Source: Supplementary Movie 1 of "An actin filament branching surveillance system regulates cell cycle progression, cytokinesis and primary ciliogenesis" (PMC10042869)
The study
The authors study OFD1, a protein known to sit at centrioles and centriolar satellites (small granules around the centrosome), and ask whether it has any connection with the actin cytoskeleton. They work mainly in cultured human cells, including the non-transformed line hTERT-RPE1, and lower OFD1 with siRNA.

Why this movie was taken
It is the control (non-targeting siRNA) of a pair; the other movie shows cells given OFD1 siRNA. Living RPE1 cells carry EGFP-OFD1 (green), which here marks the centrosomal region, and RFP-LifeAct (red), which labels F-actin. Layout: top left, both channels merged; top right, LifeAct alone; bottom right, OFD1 alone; bottom left is blank. Laser scanning confocal. The methods give one image every 10 s for this type of recording; the file has 10 frames, with no clock printed. A scale bar is drawn, but its length is not given in the available text.

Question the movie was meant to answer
How is F-actin distributed relative to the OFD1-marked region in a control cell, and does either signal change over time?

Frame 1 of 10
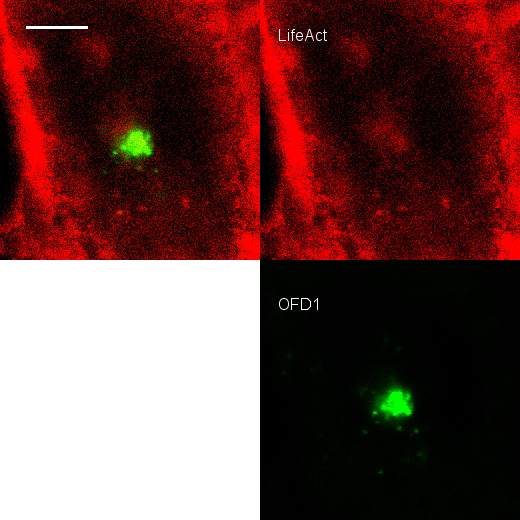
This RPE1 cell keeps most of its F-actin at its margins, while OFD1 gathers at the centrosomal region deep inside. The centrosome, a pair of centrioles in pericentriolar material, organises microtubules, and other work shows that satellites move along these microtubules, with dynein driving at least part of the movement toward the centrosome (PMC5219025). EGFP-OFD1 fits that arrangement here: one dense, lumpy cluster with a few separate granules around it, probably satellites. Individual centrioles cannot be resolved within the cluster, and expression of the tagged protein may enlarge it.

LifeAct reports a thick actin bundle along the cell edge facing an empty space, probably a contractile cable under tension, and more dense actin on the opposite side. The interior between them is actin-poor, apart from a few small puncta, possibly endocytic or vesicle-associated patches, and two diffuse patches. One covers the OFD1 cluster, where LifeAct is about 1.7 times as bright as in the cytoplasm just around it, and spreads beyond it on one side. It could be a sparse centrosomal actin network, which in resting lymphocytes is nucleated by Arp2/3 (PMC4802043), but also cortical actin from above or below, or unbound probe. The second patch, equally bright, lies well away from OFD1, so diffuse signal alone does not identify centrosomal actin.

With OFD1 not depleted, this cell sets the baseline: the coming frames test whether that central actin persists, grows or turns over while the OFD1 cluster stays put.

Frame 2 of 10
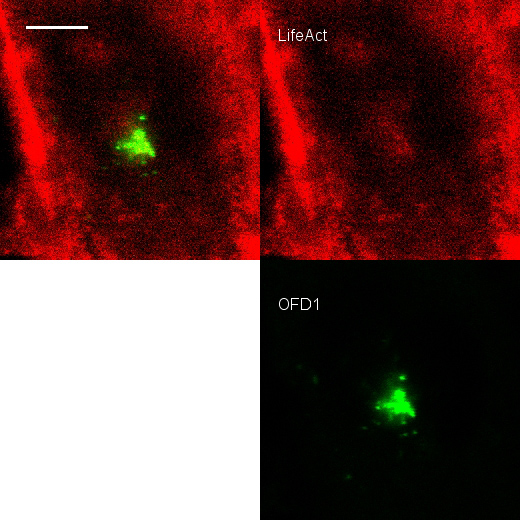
The OFD1 cluster keeps its place but rearranges its outer parts within one interval (about 10 s), as expected if a fairly fixed centrosome sits among mobile satellites. Its rounded, lumpy outline becomes a three-pointed one, and a bright granule now lies apart from it on one side. Of the small granules on the opposite side, one stays almost where it was while others are rearranged, so not all satellites move at once. Satellites probably shuttle along microtubules by dynein and kinesin, but one image pair cannot show whether the bright granule left the cluster, was arriving or entered the focal plane from another depth.

F-actin behaves differently by location. The thick edge bundle persists, but its lower end thins abruptly into a fainter tail, so the cable is being remodelled or leaving focus there. The interior puncta are dimmer but not lost, and stand in partly new places, consistent with short-lived actin on vesicles or at endocytic sites, or with a slight focus change. LifeAct over the OFD1 cluster is as bright as before, so fleeting noise is a less likely explanation. The bright detached granule carries no extra LifeAct, which argues against strong EGFP bleed-through; cortical actin or unbound probe remain possible.

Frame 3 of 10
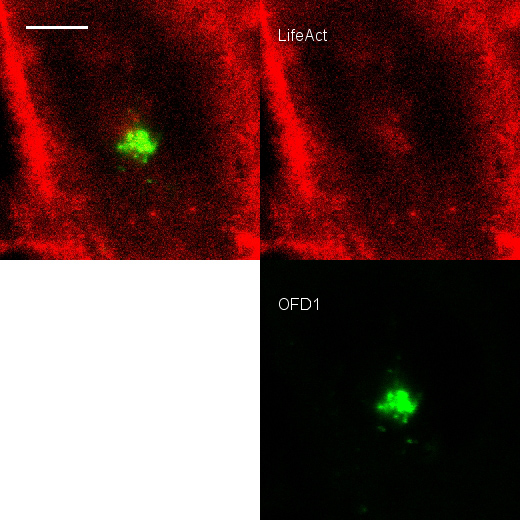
The satellite population around the centrosome keeps reshuffling while its core stays put. Within about 10 s the three-pointed OFD1 cluster becomes rounder and more compact, and the bright granule that stood apart is no longer there. It may have merged with the cluster, as dynein-driven delivery would predict, but it could also have left the focal plane. A few granules remain on the opposite side in a new arrangement.

Discrete LifeAct puncta are again visible in the interior, well away from OFD1. This fits repeated assembly of short-lived actin patches, perhaps on vesicles, though shifting focus could reveal and hide them too. At the margin, the main cable persists, but its lower end is blunter, and a separate actin band now borders the lower corner, suggesting local remodelling of the cortex.

The faint LifeAct patch beside and overlapping OFD1 persists without clear growth while the granules rearrange, so it does not visibly follow individual satellites. Its identity remains open.

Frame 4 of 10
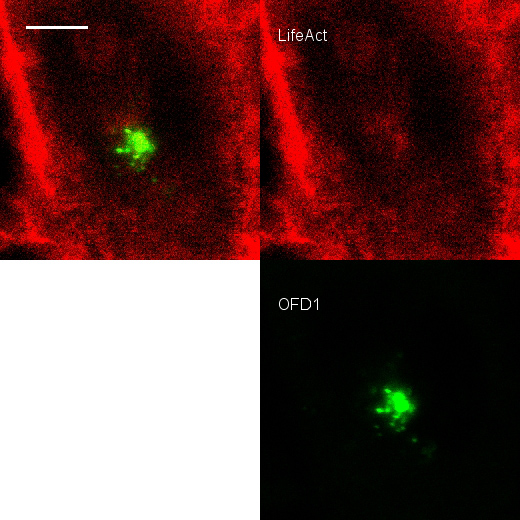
The satellite material around the centrosome loosens again while the dense OFD1 core stays fixed. The compact cluster of the last interval now has short projections on one side and a fringe of separate granules below, yet the area of the cluster is unchanged. This fits satellites moving to and fro near an anchored centrosome better than net accumulation or dispersal. A small granule below the cluster remains close to its previous place and just as sharp, so some satellites are probably paused or tethered.

Most interior LifeAct puncta have faded, leaving little more than one weak spot nearer the lower margin, as short-lived actin patches would, although a focus shift at their depth remains possible. At the lower corner, the actin band now edges a widening empty space, and a short strand runs from near the cable's end to that band, probably as the cell margin there is remodelled. The cable's end tapers again, so its earlier bluntness was probably only a fluctuation.

The weak LifeAct patch persists beside and partly over OFD1 without clear growth. The other faint patch, farther into the interior and away from OFD1, is about a third dimmer than at the start, a larger loss than in the centrosomal signal.

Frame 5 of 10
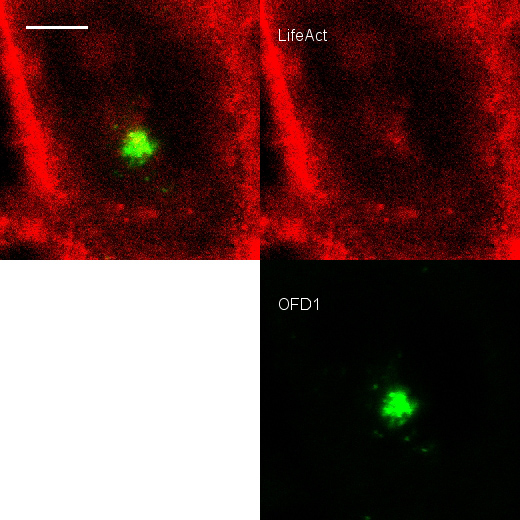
The centrosome holds its position, and its OFD1 cluster is compact again, with the side projections of the last interval gone. The granule just below it has now kept nearly the same place for three frames, about 20 s, which makes a paused or tethered satellite more likely than a passing one. Another granule appears beyond it, farther from the centrosome.

Discrete LifeAct puncta return between the centrosome and the lower margin. Two of them stand almost exactly where puncta stood in frame 3, so these sites probably outlasted the dimmer frame 4, through a focus dip at their depth or renewed assembly on the same structure; others are in new places. Because the satellite near the centrosome stayed sharp throughout, a large focus shift of the whole cell is unlikely, and the cluster's changing outline probably includes real satellite movement.

The edge cable persists, its lower end slightly shorter than at the start, and the short actin strand at the corner gives way to a broader patch above the empty space. The LifeAct signal over the upper part of the OFD1 cluster is more focal, with its brightest point clearly above those of earlier frames, while its average over the cluster is still within the earlier range. Actin there may have condensed, or come into better focus, without a net gain.

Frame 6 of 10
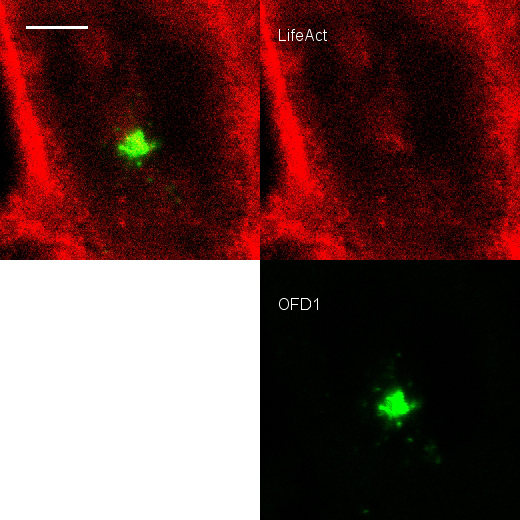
The satellites close to the centrosome rearrange while those farther out hold still. The OFD1 cluster is irregular again, with projections on both sides, but the two granules of frame 5 that lead away toward the lower interior remain within about their own width of their previous places. Fainter material and a further granule now extend this line, making a loose trail. Such a row could follow a microtubule, though no microtubules are labelled here.

F-actin puncta turn over. Most of those between the centrosome and the lower margin have faded, and the two distinct ones left lie on the cable's side, shifted from the nearest earlier puncta. Short-lived actin patches, moving vesicles or focus could each explain this. At the corner, actin again joins the cable's end to the marginal band, and the empty space beneath partly fills in.

The LifeAct signal at the centrosome persists as a short streak overlapping the OFD1 cluster. It is somewhat dimmer than in the last frame but still nearly twice as bright as the cytoplasm around it, so it is not noise. The second diffuse patch, away from OFD1, has brightened back to about its starting level, so weak interior actin or probe signal also fluctuates elsewhere.

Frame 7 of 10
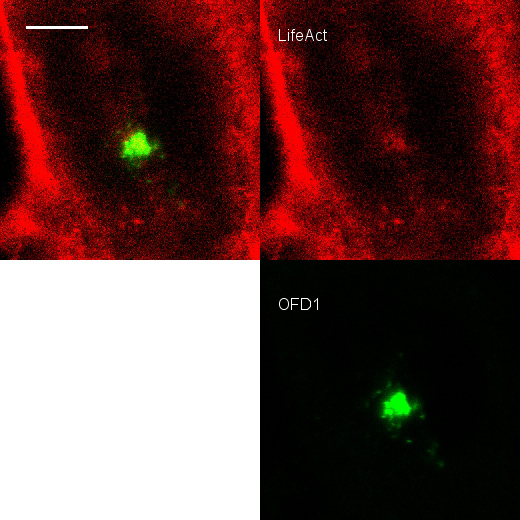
The interior actin patches change again: several LifeAct puncta stand between the centrosome and the lower margin, and the brightest is at a site where frame 6 showed none, while one near the cable's side keeps its place. Patches that come and go one by one fit local assembly, disassembly or vesicle movement better than a single shift of focus. At the corner, the joining actin gives way to a separate, compact patch below the cable's end, while the edge cable simply persists.

The OFD1 cluster is a little more compact, though still fringed with small granules. The trail of OFD1 granules toward the lower interior keeps nearly the same arrangement. These satellites are probably paused or tethered, with any outward drift too small to separate from the cluster's own slight shift.

Actin at the centrosome stands out more. LifeAct forms a compact patch over the upper part of the OFD1 cluster, where frame 6 had a streak, and is about 2.4 times as bright as its surroundings, partly because the diffuse signal around it has dimmed. It does not copy the cluster's outline, arguing against simple EGFP bleed-through. A sparse centrosomal network fits, but whether it has grown or is only better focused remains unclear.

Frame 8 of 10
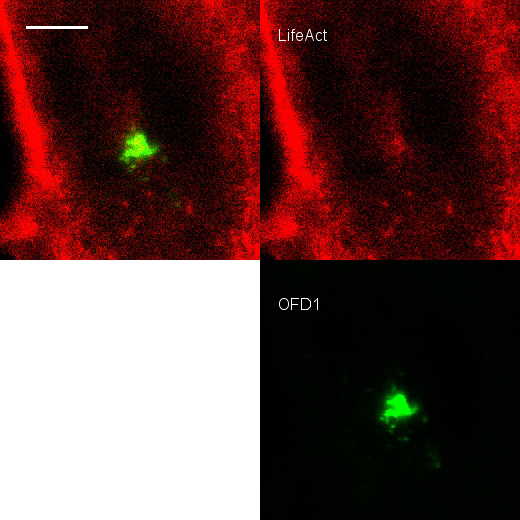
The interior actin patches keep turning over. Several discrete LifeAct puncta still lie between the centrosome and the lower margin, but the brightest one of frame 7 has almost gone and others stand in partly new places. Assembly, disassembly or movement of vesicle-associated or endocytic actin probably contributes, although small focus shifts remain possible.

The OFD1 cluster becomes roughly triangular around a fixed centrosome, and nearby fringe granules rearrange, while the first granule of the satellite trail and its far end barely move. One actin punctum lies near that end without overlapping it, so it does not mark the same satellite.

At the centrosome, LifeAct is slightly brighter over the OFD1 cluster and more drawn out, with a faint tail on the side away from the puncta. The average over the cluster is the highest so far but only a few percent above earlier values, and the cytoplasm around it has brightened too. That favours a weak, fluctuating actin pool over steady growth, but its identity is still unproven.

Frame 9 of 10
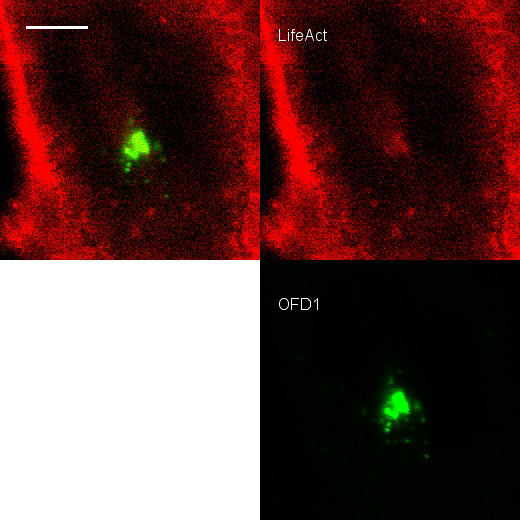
The satellites around the centrosome are now more clearly separate from its core: the OFD1 cluster loses its side projection and becomes compact, with distinct granules beside and below it. The granule below the cluster still holds its place, now for about 60 s since frame 3, as a tethered or stalled satellite would, while its neighbours in the row are new or rearranged. The faint far end of the satellite trail is gone, and a sharper granule lies closer to the centrosome. Dynein could have carried the far satellite inward, but a fainter spot already lay almost at this site in frame 8, so a resident granule coming into focus is at least as likely.

LifeAct over the cluster is again a compact patch, fading into a diffuse tail on the side away from the puncta. It stays at about 2.4 times the brightness of the surrounding cytoplasm without sustained growth, as a sparse centrosomal actin pool might, while the second diffuse patch away from OFD1 has faded to less than half its starting level.

The brightest interior punctum of frame 8 dims nearly in place while another strengthens nearer the centrosome's side of the field, which fits actin patch turnover. The edge cable persists, its lower end still slowly shortening.

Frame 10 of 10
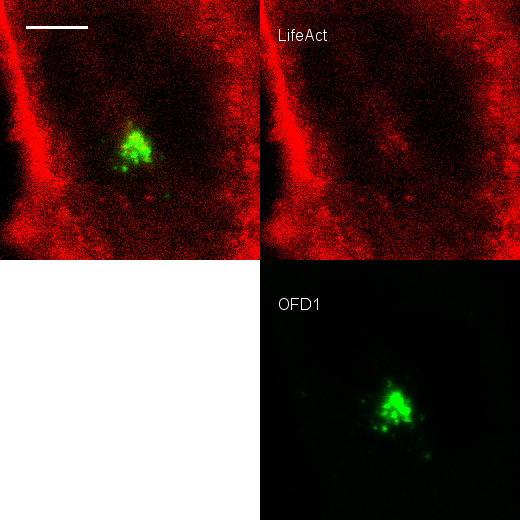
The satellite cloud rearranges once more around a centrosome that stays put. The OFD1 cluster opens into a looser triangle with small granules at one lower corner. The row of granules beneath it is lost from view, including the one that had held its place since frame 3, so that satellite has finally moved, joined the cluster or left the focal plane. The outlying granule keeps its position but dims, which gives no support to inward transport.

LifeAct over the cluster becomes fainter and more broken while still overlapping OFD1, at about twice the brightness of the cytoplasm around it. Weak actin has thus persisted there for about 90 s. Its modest absolute dimming is no greater than that of LifeAct across the field, as bleaching would give, so there is no evidence of sustained growth or loss. It is probably a sparse, fluctuating centrosomal pool, although cortex or unbound probe is not excluded. The interior puncta again occupy different places, now nearer the centrosome, through turnover, movement or focus.

The edge cable persists with a small new bulge toward the empty space, perhaps a brief protrusion. Most F-actin remains marginal throughout; whether OFD1 influences the central pool needs the depleted cell.

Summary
The RPE1 cell keeps two actin domains around a stationary centrosome: dense F-actin at its margins and a weak LifeAct signal centrally. EGFP-OFD1 marks the centrosomal region as a dense cluster that stays in place from 0 to about 90 s (times assume 10 s per frame). Its outline and nearest granules, probably satellites, rearrange at nearly every interval, as microtubule transport known from other work could explain (PMC5219025). Others stay: one granule below the cluster keeps almost the same place from 20 to 80 s and is gone at 90 s.

The edge cable persists, though its lower end slowly draws back through the movie, and a small bulge appears at 90 s. Actin at the adjoining corner reorganises as a second empty space opens (10–40 s) and partly fills in. Interior LifeAct puncta come and go, mostly in new places each time, so turnover or movement is likely, with small focus shifts possible. LifeAct over OFD1 persists throughout, fluctuating without sustained growth or loss beyond a general dimming of the probe.

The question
The movie answers it partly. Most F-actin lies at the margins, but LifeAct is also locally enriched at the OFD1 cluster, about 1.6 to 2.4 times as bright as in the cytoplasm just around it in every frame. Both signals change in detail: OFD1 changes outline around a fixed core, and central LifeAct shifts from diffuse (frame 1) to more focal (frame 5), a streak (frame 6), a compact patch (frames 7 and 9) and a broken one (frame 10). The higher ratio late on comes mainly from dimming around the cluster, not from more LifeAct in it.

Whether this patch is centrosomal F-actin is unresolved; cortex, other perinuclear actin or unbound probe remain possible. A bright detached OFD1 granule without extra LifeAct (frame 2) argues against strong bleed-through, but the saturated cluster cannot exclude some. In the paired depleted-cell movie, LifeAct at the OFD1 spots is no brighter than around them. That fits a role for OFD1, but it is one cell each with different OFD1 patterns; many quantified cells are needed.

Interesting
1. Central LifeAct is off-centre, spreading mainly to one side of the OFD1 cluster in every frame, most clearly in 1, 3, 4 and 9. It could belong to Golgi or recycling endosomes beside the centrosome. Confidence is good for the asymmetry, low for the cause. Test with z-stacks, Golgi and Rab11 markers, phalloidin and Arp2/3 inhibition.

2. An OFD1 granule just below the cluster holds almost the same place for about 60 s (frames 3 to 9) while its neighbours rearrange. It could be a satellite tethered to actin or a membrane, or a stalled microtubule cargo. Confidence is moderate, because successive granules could pause at one site. Test with faster volumetric tracking alongside a satellite marker such as PCM1, with nocodazole or latrunculin.

3. The cable's lower end recedes as actin at the adjoining corner reorganises, from a marginal band (frame 3) to a joining strand (frames 4 and 6) and a broad patch (frames 8 and 10). It could reflect contraction or adhesion remodelling. Confidence is moderate for the change, low for the mechanism. Test with myosin II and paxillin imaging, laser cutting and blebbistatin.

